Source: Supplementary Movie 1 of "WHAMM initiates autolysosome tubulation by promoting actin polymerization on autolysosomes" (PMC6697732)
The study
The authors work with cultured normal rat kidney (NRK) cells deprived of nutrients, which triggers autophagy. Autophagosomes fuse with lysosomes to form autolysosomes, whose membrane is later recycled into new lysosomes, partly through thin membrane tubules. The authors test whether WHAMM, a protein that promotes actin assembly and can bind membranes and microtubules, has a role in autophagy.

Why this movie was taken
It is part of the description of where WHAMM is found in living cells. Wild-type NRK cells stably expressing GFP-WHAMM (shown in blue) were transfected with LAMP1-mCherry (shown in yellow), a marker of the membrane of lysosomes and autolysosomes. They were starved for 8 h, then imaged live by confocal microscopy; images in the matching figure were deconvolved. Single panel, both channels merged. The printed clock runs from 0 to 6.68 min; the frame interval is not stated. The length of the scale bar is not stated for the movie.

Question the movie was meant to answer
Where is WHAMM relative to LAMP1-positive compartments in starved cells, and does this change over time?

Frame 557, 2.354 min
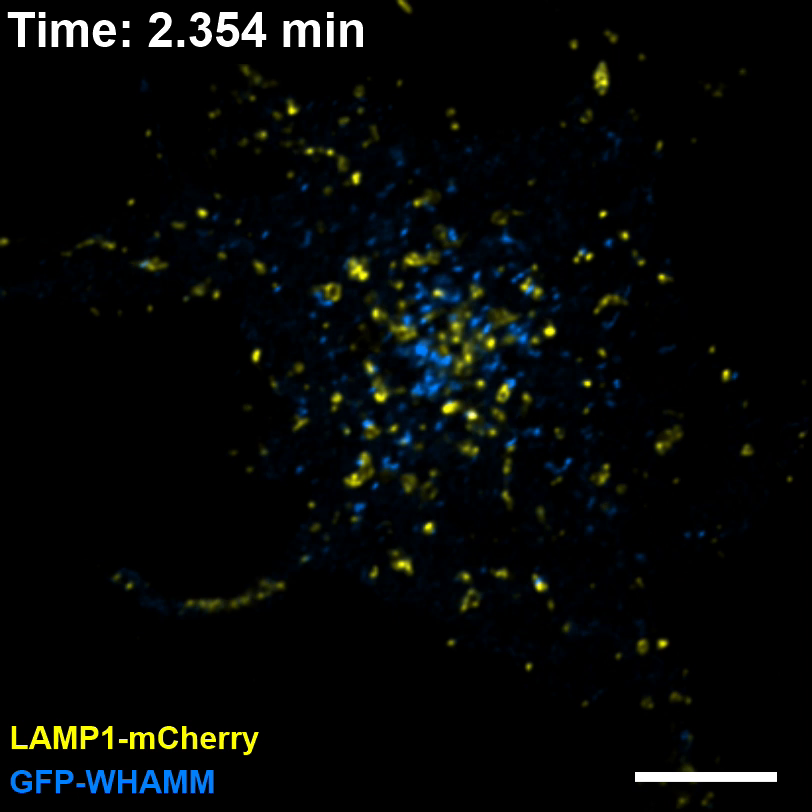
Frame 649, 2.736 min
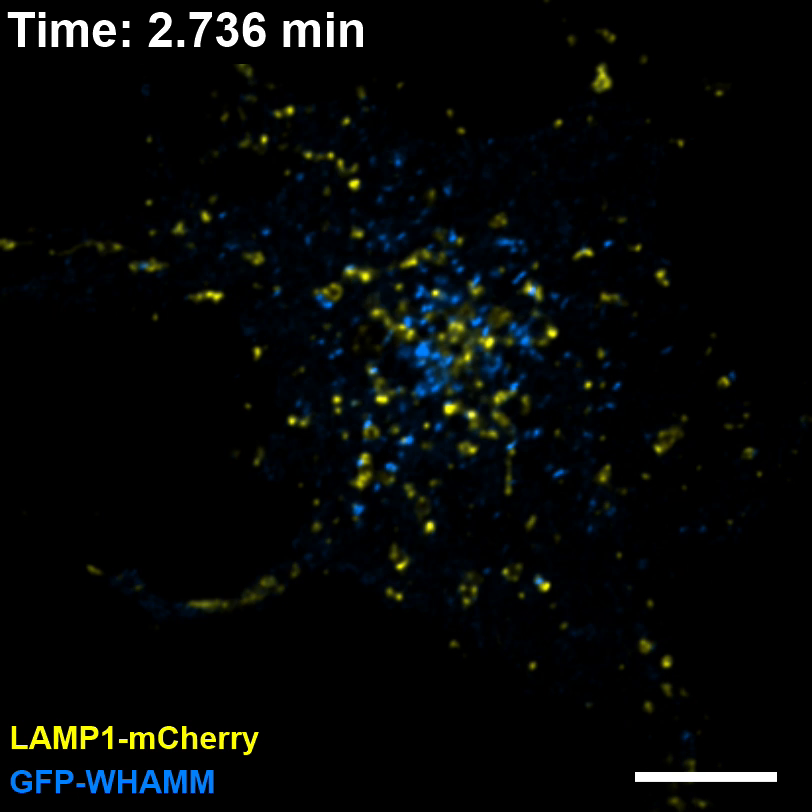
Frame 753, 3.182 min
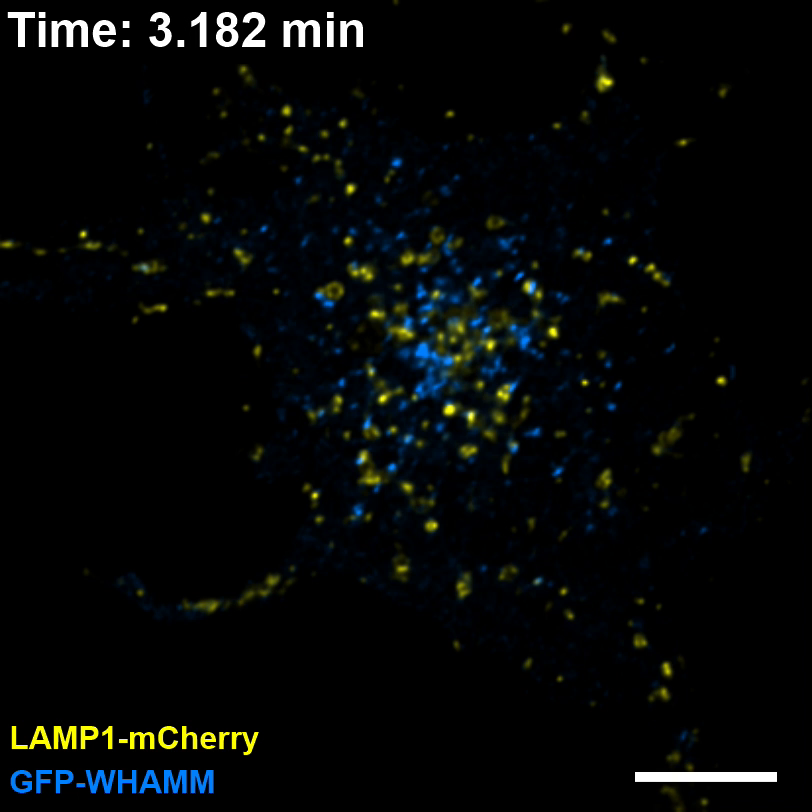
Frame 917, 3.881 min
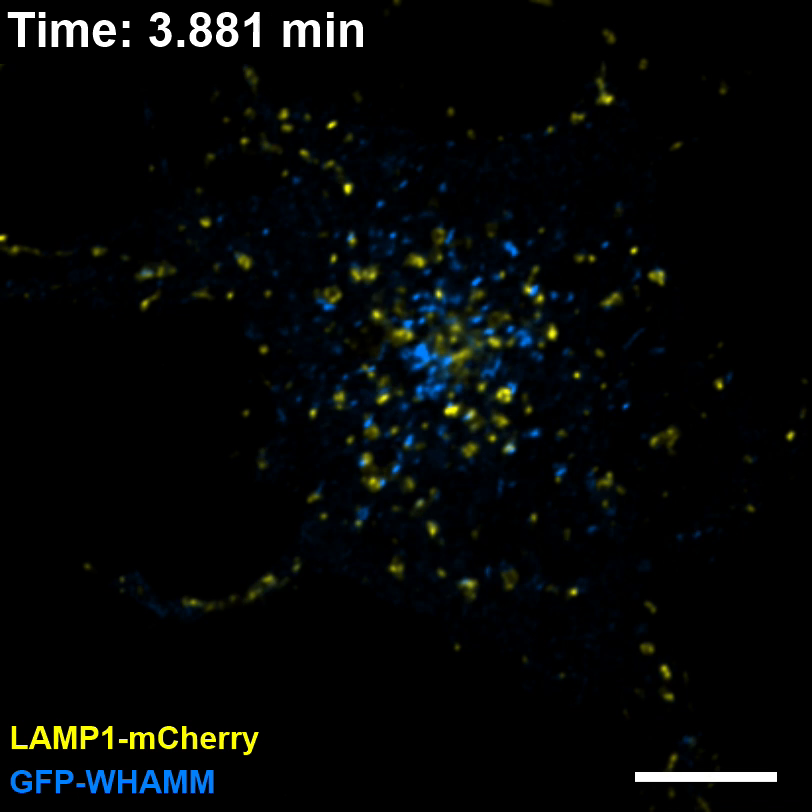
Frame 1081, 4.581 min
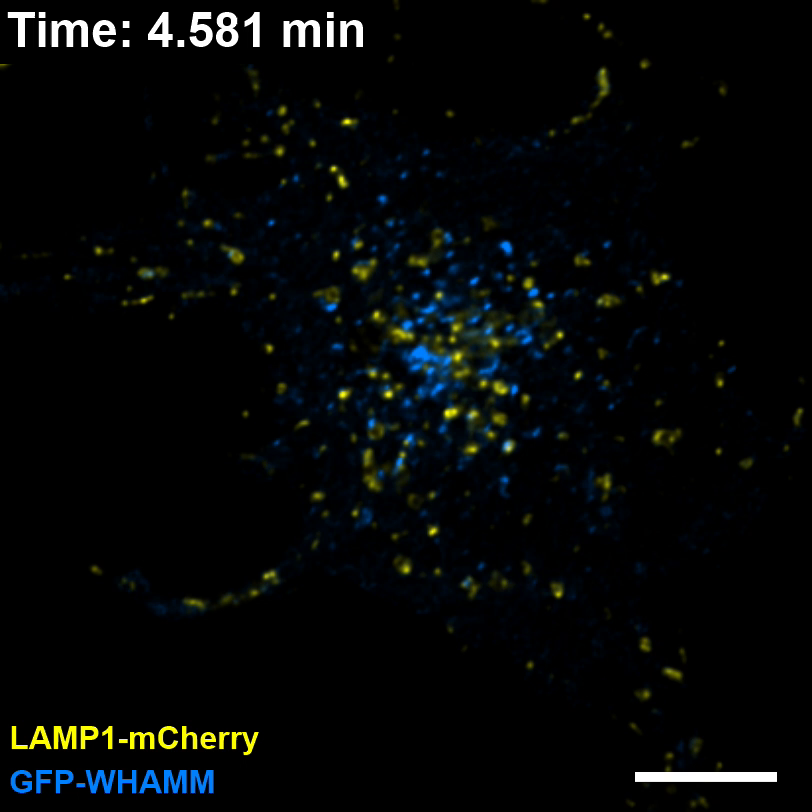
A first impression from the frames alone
WHAMM coverage peaks after an extension collapses, then WHAMM leaves: the same order on two compartments. Seen: below and right of the centre, WHAMM sits as a small patch at the inner end of the LAMP1 profile while it is long (about 2.0-3.3 min). After the profile shortens, WHAMM overlaps almost the whole compact body (3.8-4.6 min), then the overlap is gone by about 5.5 min with LAMP1 still there. On the left ring, WHAMM marks the base of a tubule (4.0-4.6 min), is brightest on the rounded body just after retraction (about 4.7 min), and is mostly lost after 5.8 min. Known: WHAMM activates Arp2/3, and membrane tension affects many membrane-bound actin regulators. Inference: a simple initiation model predicts most WHAMM before or during extension, whereas here the peak follows recoil. WHAMM may bind slack or curved membrane released by a collapsed tubule, may be swept back with the membrane, or may belong to a failed attempt that is then reset. Only two cases are available, and both could be docking of a WHAMM-bearing neighbour.

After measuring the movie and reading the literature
WHAMM surge after tubule collapse: not general
In one cell, two lysosome-type compartments carried somewhat more of an actin-promoting protein after a thin extension shortened and later lost it, but the protein was already there before or during the extension, the rise is within noise on one of the two, and 38 other shortening events showed no average rise.

The authors propose that WHAMM helps start tubules from autolysosomes. The first reader saw the reverse order on two LAMP1 compartments: most WHAMM after an extension collapses, then none. Volume imaging, an actin probe and a second cell would be needed to settle this and are not available; the tests that could be run came out against it.

The raw sequence is partly there. The movie holds about 106 images 3.8 s apart. LAMP1 fades to half while WHAMM stays steady, so the losses are not bleaching, though later merges look whiter.

On the beaded profile, WHAMM at the inner end is already strong while the profile is long and rises about 40% after it shortens; LAMP1 there doubles. Coverage grows largely because LAMP1 comes up to a waiting patch. The profile has dark gaps, and before 'collapse' a rod is separate from the WHAMM-bearing end. A WHAMM-only streak arrives first; the patch stays off-centre, co-moves weakly, slips aside and vanishes by 5.22 min. A docked neighbour explains this at least as well as recruitment.

The ring is a better tubule. But WHAMM was on it at 3.3 min and at the tubule base at 4.1-4.6 min. The first rounded image dips, the next two peak, and the rounded phase exceeds the tubule phase by only 14%, within noise (p = 0.32). WHAMM is lost in one interval at 5.73-5.79 min. One plane cannot separate release from rotation out of focus.

If recoil recruited WHAMM, other compartments should show it. In 38 WHAMM-positive peripheral shortenings with LAMP1 conserved, WHAMM rose in 21 and the mean change was null, while an added 40% would have stood out at five or more null deviations. The detector finds a ring event but not the bead event, so a small subset remains possible. Extension-aligned averages did not show a prior rise either. Of 7 sustained WHAMM losses found, 3 followed a shortening, close to the 33% expected by chance, and 3 were gradual.

There is no independent repeat: Movie 2 is the same ring, and Movies 3 and 4 lack WHAMM. The paper reports WHAMM at body and base, draws no retraction or release, and deferred a reviewer's question on turnover. Turnover of WASH, a related activator, is known on endosomes.

Verdict: in 2 compartments of 1 cell WHAMM outlasts an extension and is later lost. A surge caused by collapse is not supported; cause and mechanism are untested.

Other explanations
1. Docking and leaving of a separate WHAMM-bearing structure, about 55% for the beads. For: a WHAMM-only streak enters at 1.9 min; centres are offset; co-motion weak; patch displaced sideways before vanishing. Against: mostly within about 5 px for over 2 min.
2. Patch rotates or leaves the focal plane, about 30% as a contributor to the losses. For: one-interval loss, single plane, WHAMM moves round the ring. Against: the ring stays nearly negative for 0.9 min.
3. WHAMM swept back with the membrane, about 10%. Against: little WHAMM on either tubule.
4. Recruitment to slack or curved membrane after recoil, about 7%. For: two bright ring images and +40% on beads. Against: dip at 4.71 min, ring p = 0.32, no rise over 38 events.
5. Display artefact: LAMP1 bleaching whitens the merge; it adds to the impression only, as blue-channel numbers are independent of it.
6. Row of separate LAMP1 vesicles, not a tubule: plausible for the beads (gaps), less so for the ring.

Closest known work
Nearest: PMC6697732 (source; opened): same cells and probably the same ring; WHAMM at body and tubule base; no order relative to retraction and no loss. PMC3380866 (opened, passages): WASH, another Arp2/3 activator, turns over on endosomes and branched actin promotes its detachment; different protein, FRAP and drugs, not aligned to collapse. PMC9274145 (opened, passages): branched actin confined to the endosome bud neck; buds can collapse or divide; no post-collapse surge in the passages read. PMC7773396 (opened, passages): INPP5K lowers PI(4,5)P2 on autolysosomes and limits tubule persistence; a possible route to WHAMM loss, untested. Left as new: only a description, on 2 compartments of 1 cell, that WHAMM can stay after shortening and be lost later. No paper found in 9 searches aligns WHAMM to retraction.

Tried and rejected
Strict retraction detector (87 events): WHAMM sum falls after shortening, but so does area (splits), so mean and cover are used; it caught neither featured event and was replaced. Relaxed detector with LAMP1 conservation: catches a ring event only; null. A general 'losses are abrupt' claim was dropped: 3 of 7 detected losses are gradual. A link of loss to earlier shortening was dropped: 3 of 7 against 33% by chance. Candidate ring at x 145, y 265 was rejected as the described object: it keeps WHAMM almost throughout and shows no clear collapse. Bead length from a fixed column was unreliable because of gaps. Extension-aligned averages show no WHAMM rise before extension, so the paper's initiation order is not shown here either.

